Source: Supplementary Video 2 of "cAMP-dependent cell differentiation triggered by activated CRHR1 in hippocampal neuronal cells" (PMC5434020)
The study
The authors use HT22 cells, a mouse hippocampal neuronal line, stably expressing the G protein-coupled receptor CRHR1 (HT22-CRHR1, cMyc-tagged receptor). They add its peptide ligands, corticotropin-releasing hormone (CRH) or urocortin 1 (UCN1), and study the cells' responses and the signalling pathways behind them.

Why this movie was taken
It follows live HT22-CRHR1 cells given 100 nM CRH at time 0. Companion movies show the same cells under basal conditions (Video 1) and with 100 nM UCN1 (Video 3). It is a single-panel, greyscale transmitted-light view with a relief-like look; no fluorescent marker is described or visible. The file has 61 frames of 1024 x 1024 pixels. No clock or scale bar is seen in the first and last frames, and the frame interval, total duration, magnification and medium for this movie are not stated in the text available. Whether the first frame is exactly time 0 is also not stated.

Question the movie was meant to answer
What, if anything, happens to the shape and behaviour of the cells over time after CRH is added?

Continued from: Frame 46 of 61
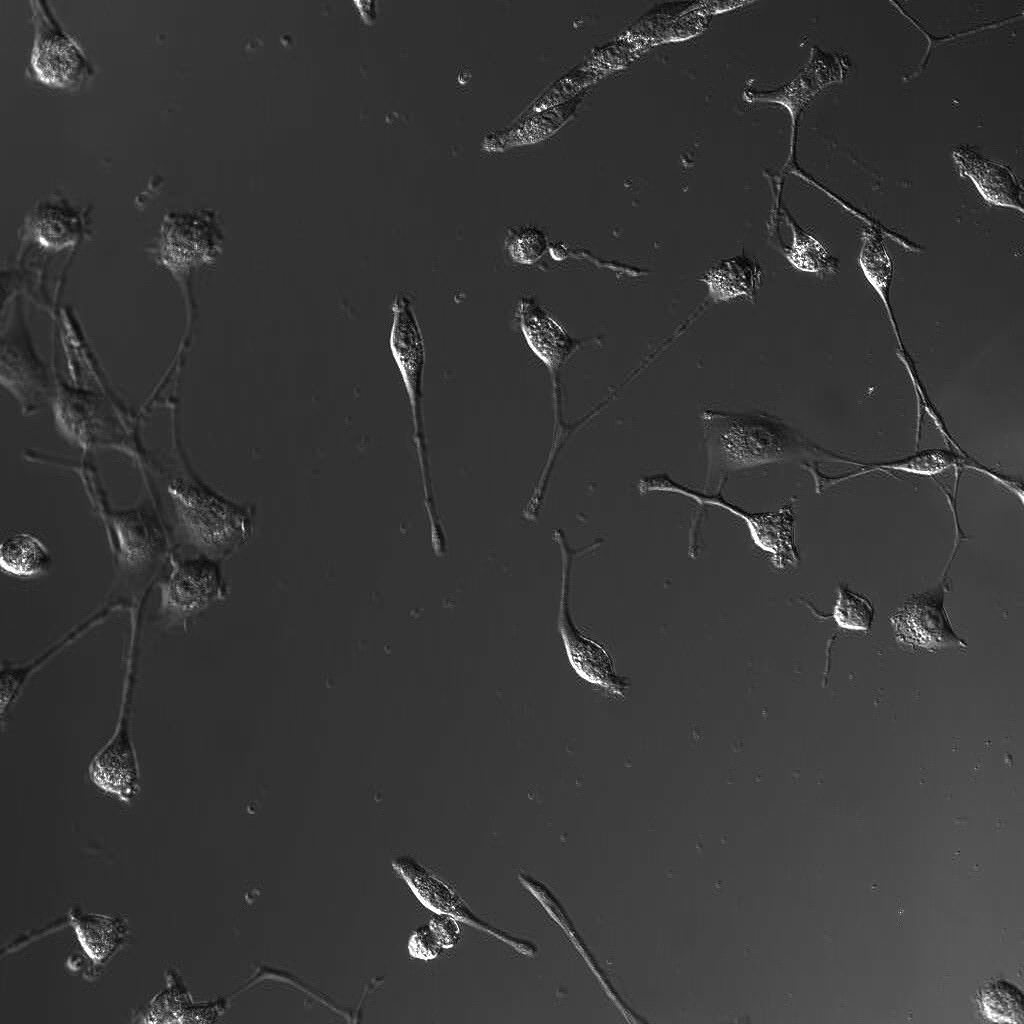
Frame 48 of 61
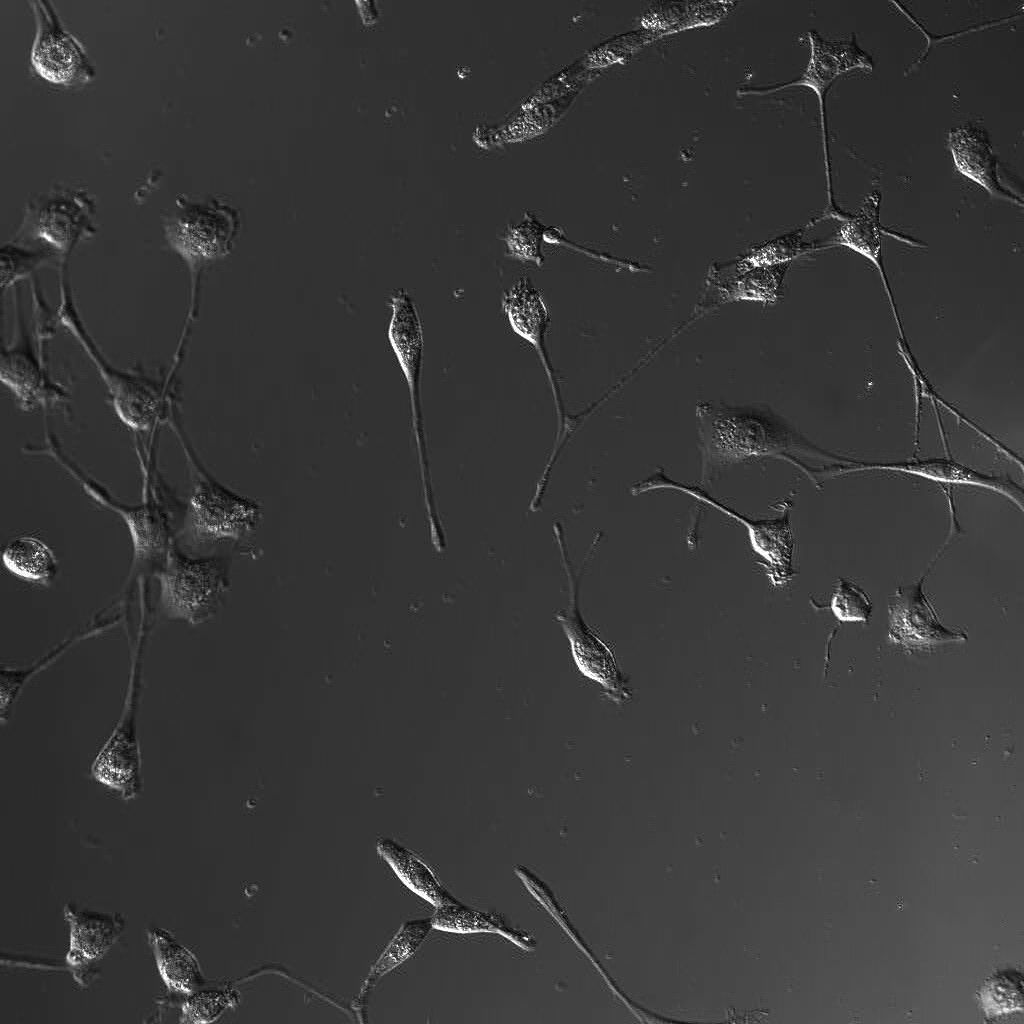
Cells are meeting along existing threads and respreading against each other. At the upper right, the compact granular cell is carried toward the central spindle's partner, and within two frames both bodies flatten side by side. An arm joins them to the cell at the branch point, which also spreads, probably because contact provides new adhesion. The partner's long thread holds throughout.

Below, the newly divided daughters elongate in opposite directions: one follows its neighbour's tail and the other rejoins the forked process I said had been left behind. That link may never have fully broken, and it is another process guiding post-mitotic respreading.

The fork-tailed cell's branch point shifts toward its body while both tips stay put. The tail is probably splitting under tension between two anchors, without new sprouting. The central spindle absorbs its side process as its body moves off. The small rounded cell ruffles again without cleaving, favouring contraction over mitosis; the left-edge sphere becomes oval but remains undivided. No shared CRH-timed response is evident.

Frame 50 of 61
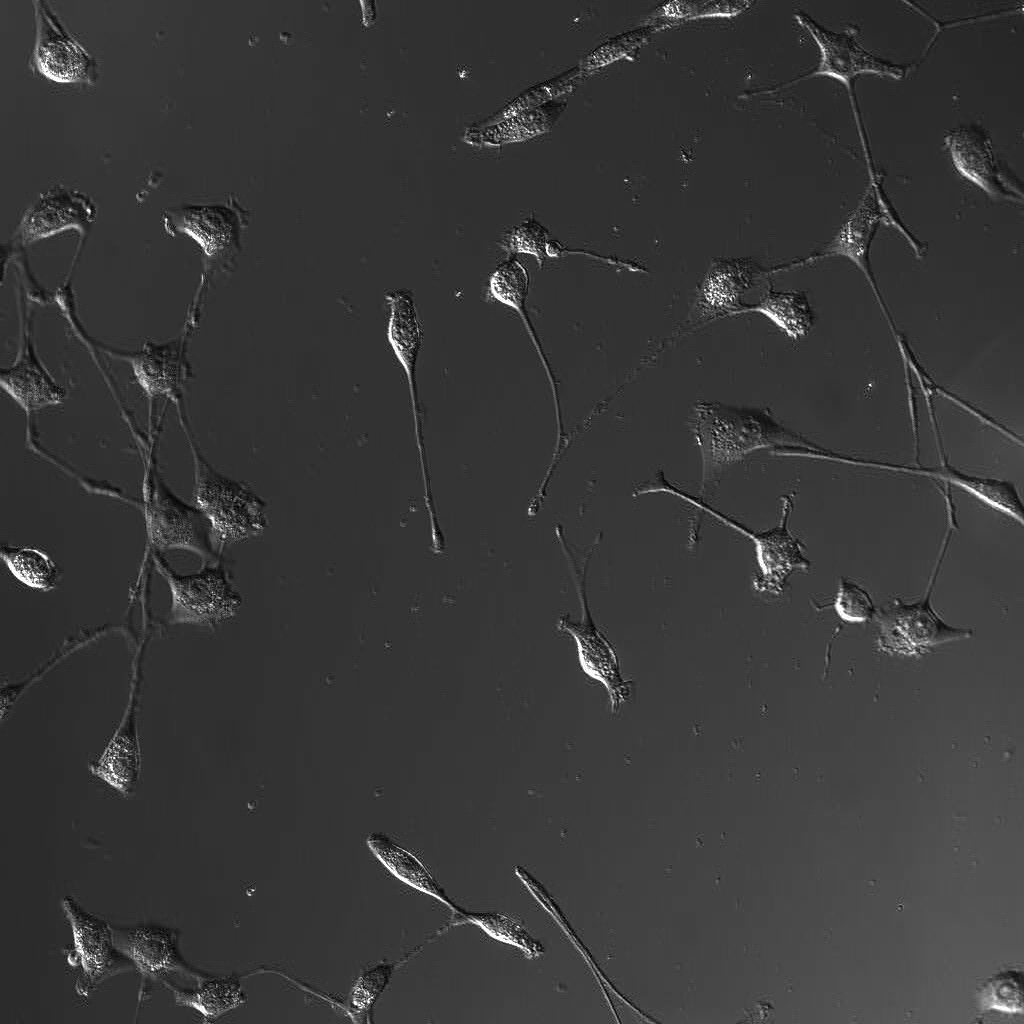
Neighbouring cells slide past each other while each keeps its own attachment, so brief contact is rearranging the network without making lasting junctions. The pair I described as spreading side by side overlaps, then separates into two ruffled bodies. The far body now carries the central partner's long thread, and the near one the arm to the branch-point cell, so they probably swapped places. The stretched thread has become faint and beaded but still runs to the central spindle's tail.

The central spindle advances until its rounded body touches the small contracted cell, its tail tip still fixed. At the upper right, the star-like cell shifts and reaches an arm to a neighbour's forked process, which suggests active protrusion. At the lower left, one cell drops its long side process within a frame, while a nearby spindle flattens against it.

The left-edge oval cell now shows a short process but no cleavage, weakening my suspicion of mitosis. These local gains and losses still reveal no shared CRH-timed response.

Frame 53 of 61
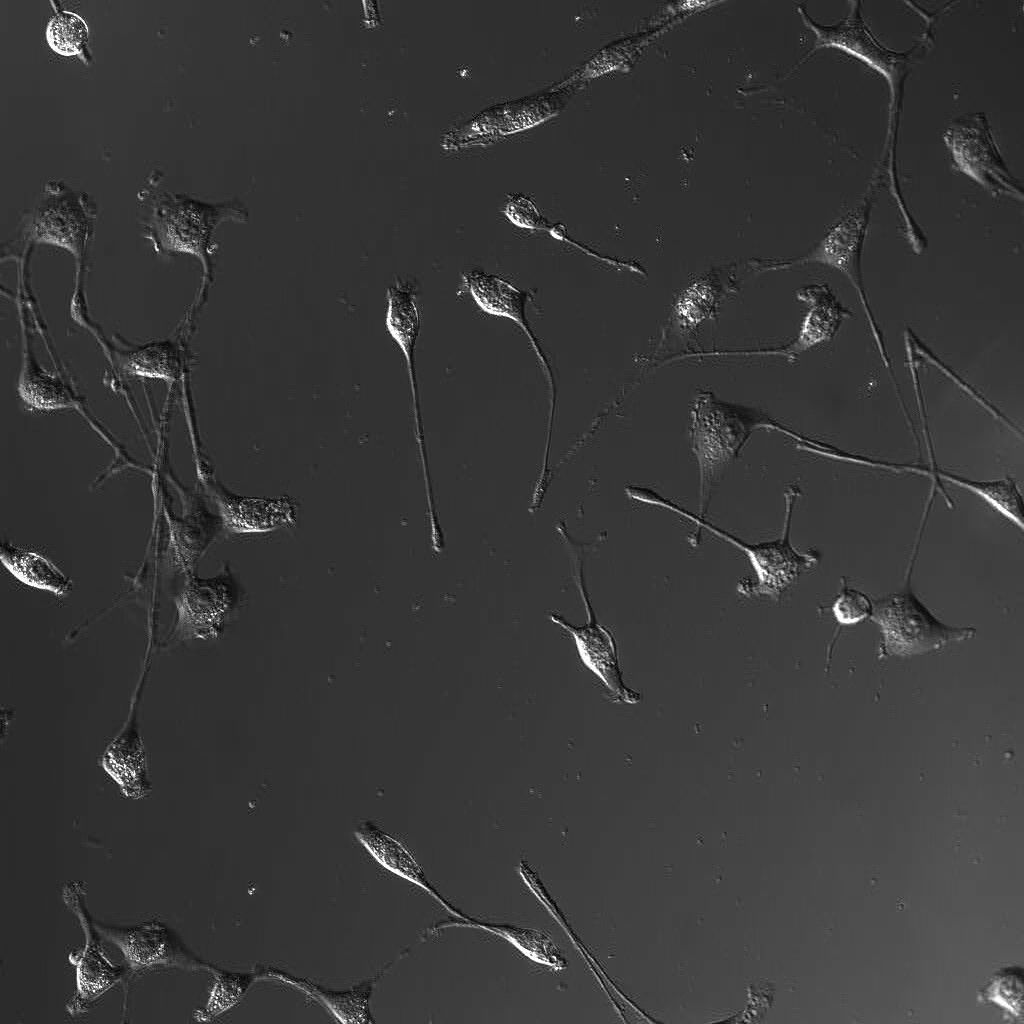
Crawling cells are pulling apart again, which makes the apparent position swap credible. The far cell moves away within two frames, drawing out a firm tail that meets the faint beaded thread beneath its former neighbour. That neighbour shifts down toward the thread, and its arm to the branch-point cell thins. The thread still holds, so even a very thin, beaded attachment can persist while the cells at its end rearrange.

The central spindle breaks contact with the small cell and moves off, its tail tip still anchored; the small cell narrows to a spindle without dividing. The left-edge cell likewise elongates uncleaved, making mitosis unlikely there. At the upper right, the star-like cell shifts and its body is drawn into concave arches, as expected for a contractile cell held at several anchors.

At the upper left, a cell becomes a sphere with thin processes, probably entering mitosis. A left-hand cluster link largely disappears. No shared CRH-timed response is evident.

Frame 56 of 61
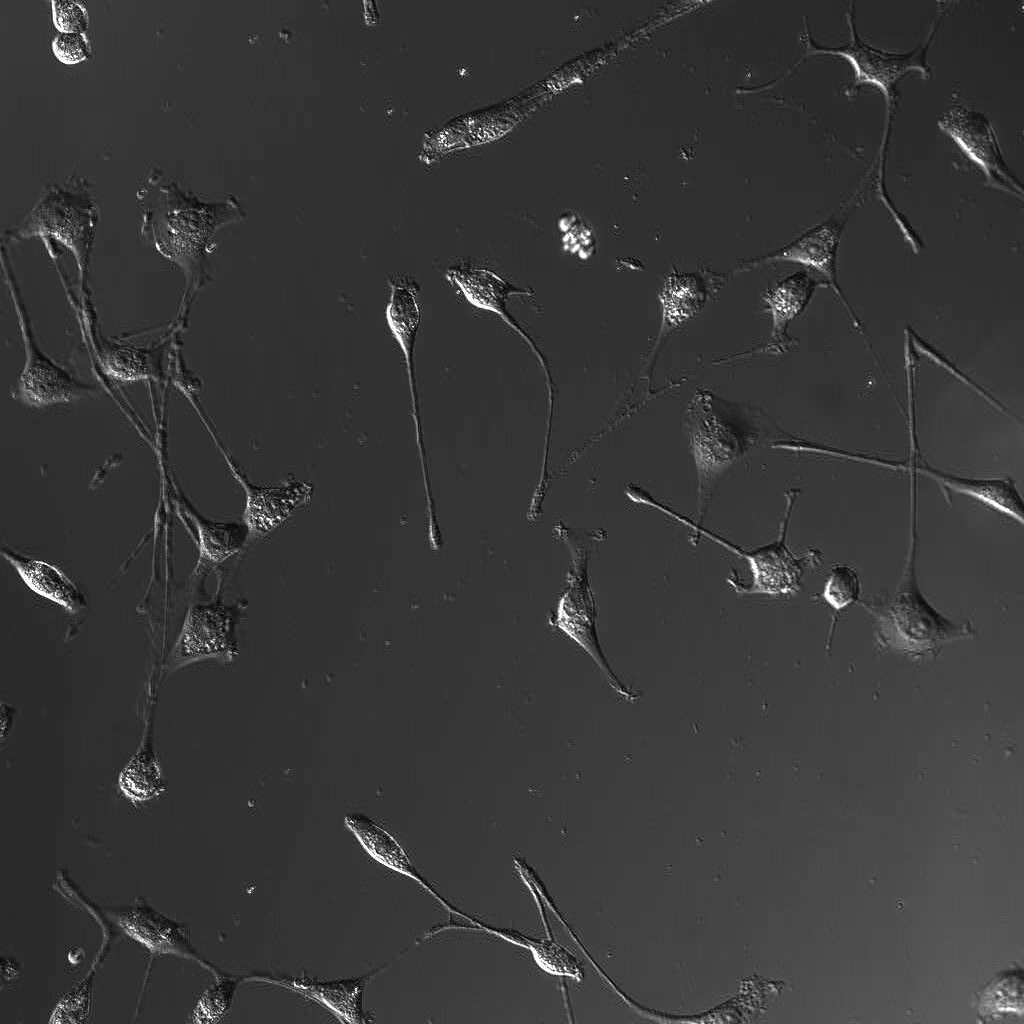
One cell now appears to die, the first convincing death I have noted. The small spindle with the beaded process keeps its shape for two frames, then collapses within one into a cluster of bright blebs beside a stranded fragment. Apoptosis is likely, with caspase-driven actomyosin contraction probably driving the blebbing, though no death marker is present. Its earlier shrinking and process loss, which I read as simple contraction, may have been early decline. This was the smallest of the three cells from the three-lobed mitosis. In other cells multipolar divisions typically give inviable progeny (PMC10602348), so a faulty chromosome share could explain this death without CRH.

The upper-left sphere cleaves, confirming mitosis. The far cell's tail thins and parts as that cell rises against the branch-point cell, while its former neighbour draws out a tail to the surviving beaded thread; the resulting Y-shape reflects contact and tension, not sprouting.

The fork-tailed cell reverses: its body slides back toward the fork and its former front narrows to an anchored tail, so tail and front are interchangeable here. No shared CRH-timed response is evident.

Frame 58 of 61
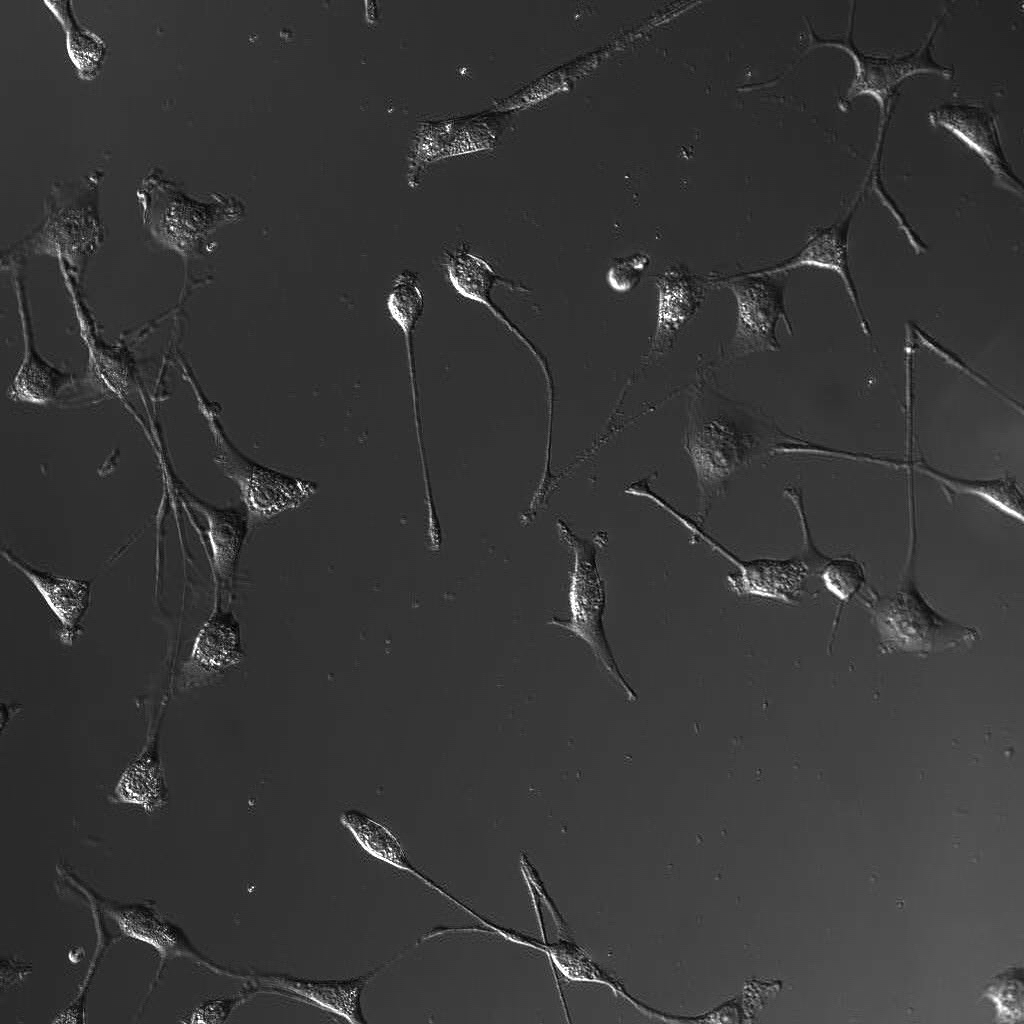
The collapsed spindle does not scatter into apoptotic bodies. Its blebs shift together toward the stranded fragment, then by the last frame merge into a rounded body with one smaller bleb, so they had probably stayed connected. Death remains likely, but a living cell with a contractile, blebbing cortex is possible.

Surviving cells mainly respread along contacts. The upper-left daughters elongate with a narrow link, and the left-edge spindle broadens into a fan with its tail kept. The far cell flattens beneath the arm joining its former neighbour to the branch-point cell, while its own connection to the beaded thread becomes hard to follow; the neighbour keeps its tail to that thread. The branch-point cell loses its long lower thread within one frame, keeping a short arm.

In the left-hand cluster, the square lower cell compacts on its stalk. Two long-tailed cells near the centre hold their tips fixed. Spreading and compaction coexist, so no shared CRH-timed response is evident.

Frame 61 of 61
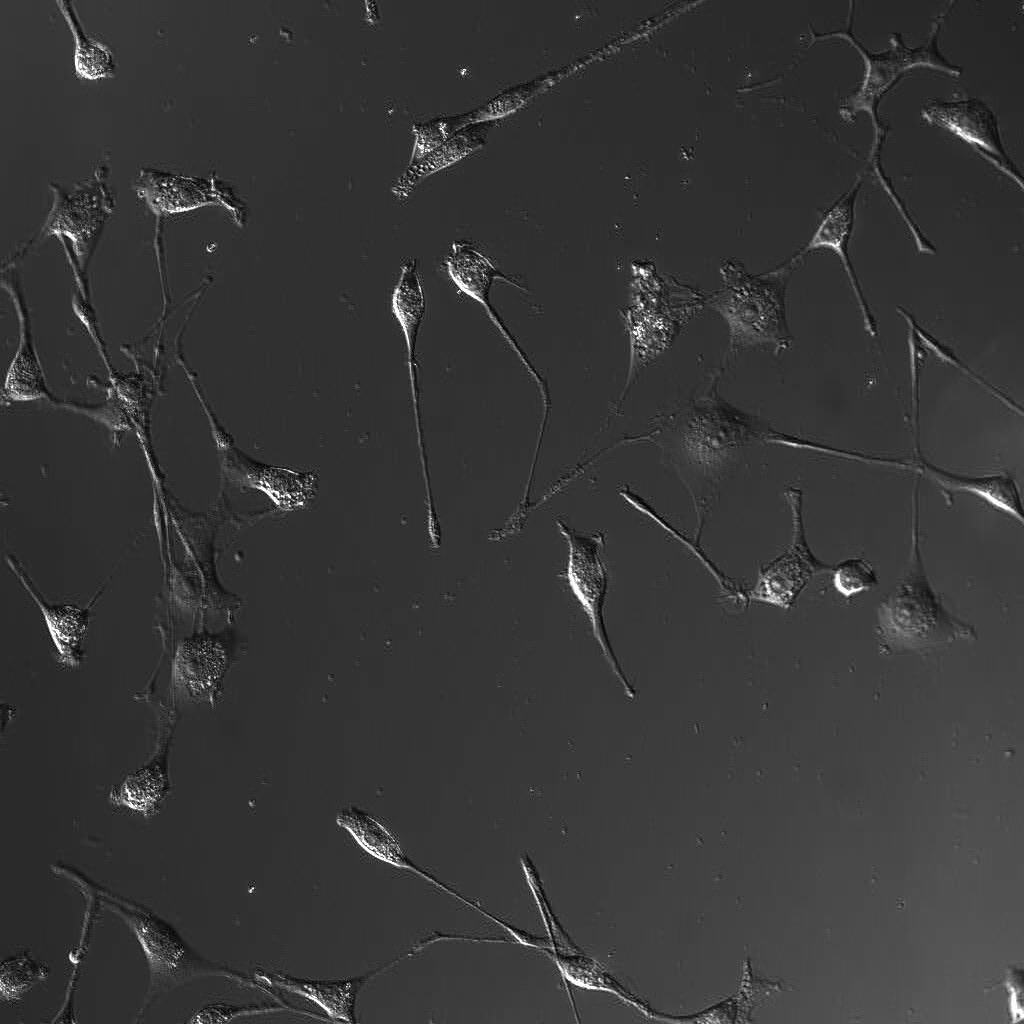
Long processes now dominate: roughly two in three countable cells carry one longer than the body, compared with about 6 of 15 at the start, and the longest are nearly twice as long. This fits a gradual, cumulative shift better than a synchronous response. Known cAMP signalling downstream of CRHR1 could favour it by lowering RhoA contractility, but crawling and contact stretching also make processes. The companion field kept without CRH builds up long processes over the same number of frames too, so elongation alone does not show CRH acting.

The two central long-tailed cells keep their anchors, and the fork-tailed cell loses its side process and becomes a spindle. In the left-hand cluster, the lower cells flatten into each other while the top cell narrows above a firmer stalk. The small sphere beside the lower-right flat cell breaks free of it but stays uncleaved, so mitosis is unproven.

The blebbed cell touches the far cell's former neighbour and disappears as that cell spreads there, leaving bright granules at its edge. Fragmentation, engulfment or detachment are possible; death is now likelier than recovery.

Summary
HT22-CRHR1 cells are proliferating and crawling, and their shape reflects protrusion, actomyosin contraction and adhesion. CRHR1 typically raises cAMP, which in other neuronal lines can lower RhoA-driven contractility and favour processes; no signalling is visible here. The frame interval is unstated, so times are frame numbers. At frame 1 the cells are sparse, mostly wedge- or spindle-shaped, and about 6 of 15 already have long processes. Up to about frame 25, mitosis dominates: cells round, cleave and respread, most tails retract, often within one frame, and total process length falls below its starting level. From about frames 28 to 38, bodies advance from anchored tips and draw out longer tails, though several still snap back. By frame 48, cells are linked by long threads, some branched where contacts are stretched. One mitosis (frames 22–23) gives three cells, and the smallest collapses into blebs at frame 56 and probably dies. At frame 61, roughly two in three cells have processes longer than their bodies. Divisions and incoming cells have made the field more crowded.

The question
The movie answers this partly. After CRH, the population does not sprout at once: process length is steady at first, dips during the early wave of divisions, then climbs from about frame 35. The longest processes go from about 2 mitotic-cell diameters at the start to about 1 in the dip and 4 at the end. The cells keep crawling and dividing throughout. Many processes lengthen by body advance, with less frequent signs of active protrusion (frames 38–44, 50), so the net change resembles neurite elongation without proving a single mechanism. The basal movie limits the conclusion. Untreated cells also round, divide, crawl and build up long threads, roughly doubling their longest processes over 61 frames. The longest late processes are about 1.6 times longer with CRH than without, and similarly long with UCN1, but there is one field per condition, densities differ and scales are unstated. Quantified work from the same laboratory reports that CRH elongates neurites and rounds somas in HT22-CRHR1 cells, depending on soluble adenylyl cyclase and PKA (PMC11446442). This movie is compatible with that but cannot establish it alone.

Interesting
First, tail anchors seem to last longer late on. Early tails often release, whereas two central cells keep their tip sites almost fixed from frame 38 to 61. Reduced RhoA contractility or stronger adhesion could explain this. Confidence is moderate, from few cells. Tip lifetimes could be measured with and without CRH, adding a CRHR1 antagonist, soluble adenylyl cyclase inhibition or RhoA biosensors.

Second, some processes appear to survive mitosis and guide a daughter's respreading (frames 28–33, 46–48). In other cells, retraction fibres keep a memory of the mother's shape and guide respreading (PMC7614879). Shape might therefore be inherited, letting processes accumulate despite division. Confidence is moderate, because neighbours' strands overlap. Sparse membrane and tubulin labels would show who owns each process.

Third, the only convincing death is in the smallest cell of a three-way division. Multipolar divisions typically give inviable progeny in other cells (PMC10602348), so chromosome loss may explain it better than CRH. The three-cell lineage is clear; a binucleate daughter separating late is an alternative, and the cause of death is a guess from one cell. Histone and tubulin labels would show the spindle, and counting such divisions in all three conditions would test any link to CRH.

